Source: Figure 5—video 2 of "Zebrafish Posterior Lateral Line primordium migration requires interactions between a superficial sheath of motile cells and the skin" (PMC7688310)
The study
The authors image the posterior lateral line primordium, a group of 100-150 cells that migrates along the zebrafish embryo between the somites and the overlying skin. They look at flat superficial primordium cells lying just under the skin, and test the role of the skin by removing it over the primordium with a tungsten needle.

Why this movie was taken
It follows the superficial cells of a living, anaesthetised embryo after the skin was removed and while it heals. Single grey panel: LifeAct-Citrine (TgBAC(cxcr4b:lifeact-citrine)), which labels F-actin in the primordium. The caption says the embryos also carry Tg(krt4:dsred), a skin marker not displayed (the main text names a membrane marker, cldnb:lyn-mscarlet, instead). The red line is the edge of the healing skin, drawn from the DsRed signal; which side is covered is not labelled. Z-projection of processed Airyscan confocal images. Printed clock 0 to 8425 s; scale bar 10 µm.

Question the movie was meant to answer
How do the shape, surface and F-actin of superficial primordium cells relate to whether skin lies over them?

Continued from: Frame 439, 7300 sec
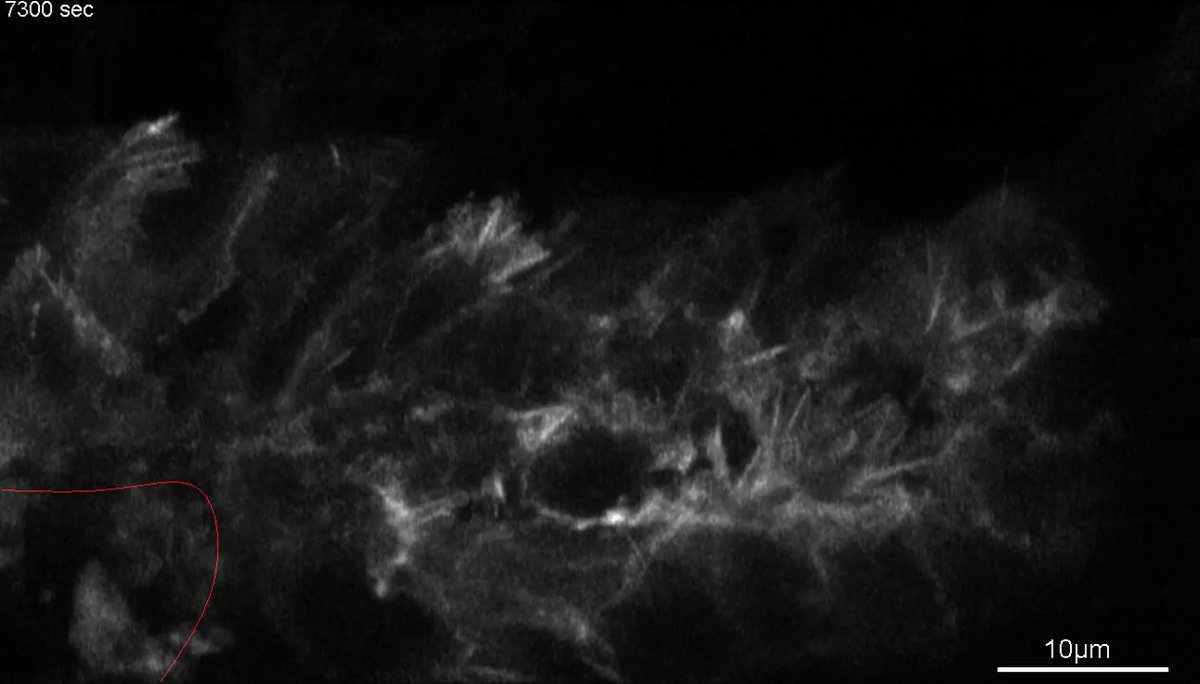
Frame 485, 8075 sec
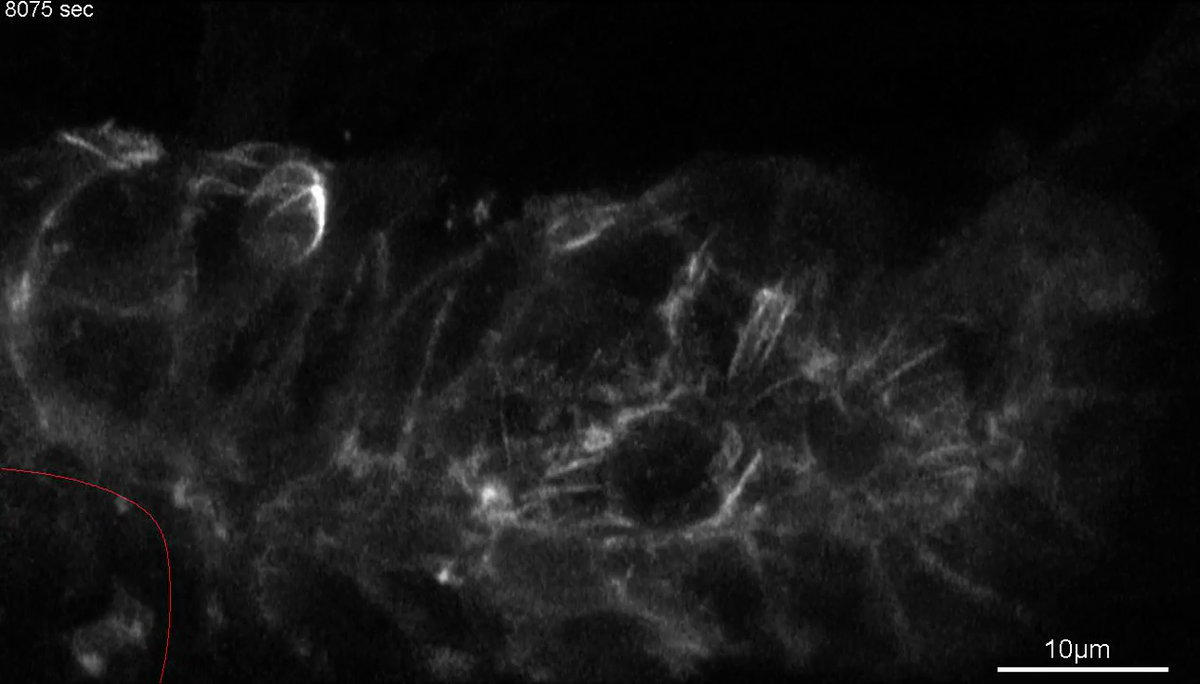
The covered superficial cells keep rebuilding lamellipodia as they advance, and the front now keeps pace with the middle of the group. The dark hollow and a bright actin spot behind it both advance 3 to 4 µm (0.2 to 0.3 µm/min), and the faint front gains about 3 µm. Specks outside the group do not advance with them, so this is continued migration rather than drift of the whole field.

The hollow stays 6 to 7 µm wide as F-actin turns over around it: a spiky arc becomes paired bundles at 7675 sec, a radiating fan by 7825, then separate combs by 8075. This favours a flat cell's actin-poor interior, but a persisting gap could look the same.

On the upper flank, about 15 µm from the skin edge, a ribbed sheet folds into an arched band by 7550 and a rounded body by 7675. That body flattens at 7925, then returns as a 5 µm bright-rimmed body by 8075. Rounding thus recurs under cover, by local contraction, ruffling or blebbing.

The tongue retreats about 4 µm by 7875 sec and then reopens by about 1.5 µm, so cover stops gaining; its still-bare actin patch shrinks without visible blebbing.

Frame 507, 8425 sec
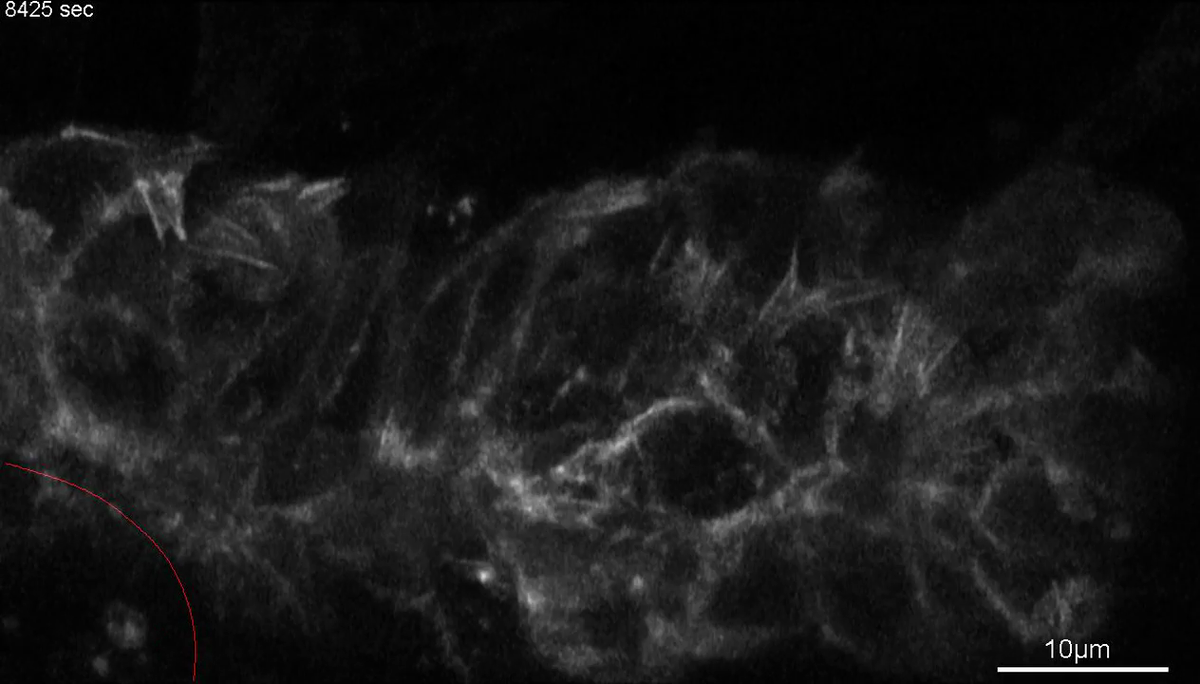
The covered superficial cells keep rebuilding lamellipodia as the group moves forward, and the skin never quite finishes closing. The dark hollow and a bright spot beside it each advance about 2 µm (0.3 to 0.4 µm/min), while specks outside the group stay put or slip backward, so migration continues and whole-field drift is not the cause. Along its lower part the tongue's tip shifts 1.5 µm forward, perhaps because moving cells carry the skin edge with them, even as its upper shoulder closes slightly.

The bright-rimmed body on the upper flank folds within 50 seconds, becomes a ring by 8250 sec and is a flat, ribbed sheet by 8325, so rounding under cover is again reversible. A sheet with a microspike partly veils the hollow at 8250, spikes radiate at 8325, then a smooth F-actin arc borders it by 8425. A protrusion crossing a gap would do this too, leaving its identity open.

In the tongue, F-actin dwindles to a 2 µm ring, perhaps a small bleb or fragment. Overall, cover and flatness go together, but imperfectly.

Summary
Superficial primordium cells normally lie between the somites and the skin. In cells generally, lamellipodia spread where membrane can grip, while a contractile cortex under poorly held membrane tends to bleb. From 0 sec the bare cells were mostly rounded and blebbing, apart from one flat sheet on a flank: bulges swelled nearly free of F-actin, gained a LifeAct rim, then often shrank to actin knots, the fastest within about 75 seconds, similar to other blebbing cells (PMC4632591). Bare cells and landmarks under the nearby skin at first slipped back together at 0.2 to 0.3 µm/min. As skin healed over the group from the front, flat protrusions appeared beneath it, at first briefly (375 to 625 sec), then lastingly from about 875. By 1875 sec they carried parallel F-actin bundles while bare neighbours still blebbed. Between 2875 and 4500 sec compact F-actin under the skin opened into broad, angular cell outlines. Healing then closed in from both flanks, leaving a bare tongue with no clear bleb cycles after about 4500 sec. From roughly 5000 to 5250 sec covered cells moved forward at 0.2 to 0.5 µm/min, their lamellipodia still folding and re-forming, while a rounded body in the bare tongue slipped back.

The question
Partly answered. Taking the group's side of the line as bare, most uncovered cells are rounded with blebbing surfaces and F-actin in rims and knots (0, 800 sec). Covered cells are flat, with F-actin in ribbed sheets, fans and bundles. Both states coexist at 1875 and 4500 sec, which argues against time alone, and flat cells fill most of the field by 8425. The match is imperfect: some bare patches are flat (0 to 800, 3425 sec) and some covered cells round up (3150, 8075 sec). The movie cannot show that skin causes the change, because cover increases with recovery time, few cells are followed individually, and adhesion is not separated from confinement.

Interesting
1. Membrane may detach repeatedly at one site: a large bleb held older F-actin inside a thin rim at 1125 sec, and nested rims appeared at 1700. The older cortex may be left behind as membrane peels again. The study's shorter movie with a membrane marker shows the same arrangement, with membrane bulging beyond older F-actin shells. Fairly sure, though projection can overlap separate blebs. Test with fast volumes and labelled myosin.

2. Some bare bulges lost their rims minutes before the drawn skin edge passed (5225 to 5375 sec), and a tongue body became angular by 7300. Covered neighbours may help flatten them, or skin may extend beyond the line. Unsure which. Test by imaging the skin membrane with sparsely labelled primordium cells, and by blocking healing.

3. Movement divided near the skin edge: covered cells advanced about 7 µm between 5575 and 6625 sec while the tongue body slipped back about 2 µm, and specks outside did not advance. This began more than an hour after lamellipodia first lasted under skin, so traction may need wide cover or mature adhesions, or bare cells behind may have held the group back. In the study's lower-magnification movie the tip likewise retreats about 6 µm while bare and advances as skin covers it. Moderately sure of the movement, unsure of the cause. Test by tracking nuclei against somites and removing the skin again, with a sham control.

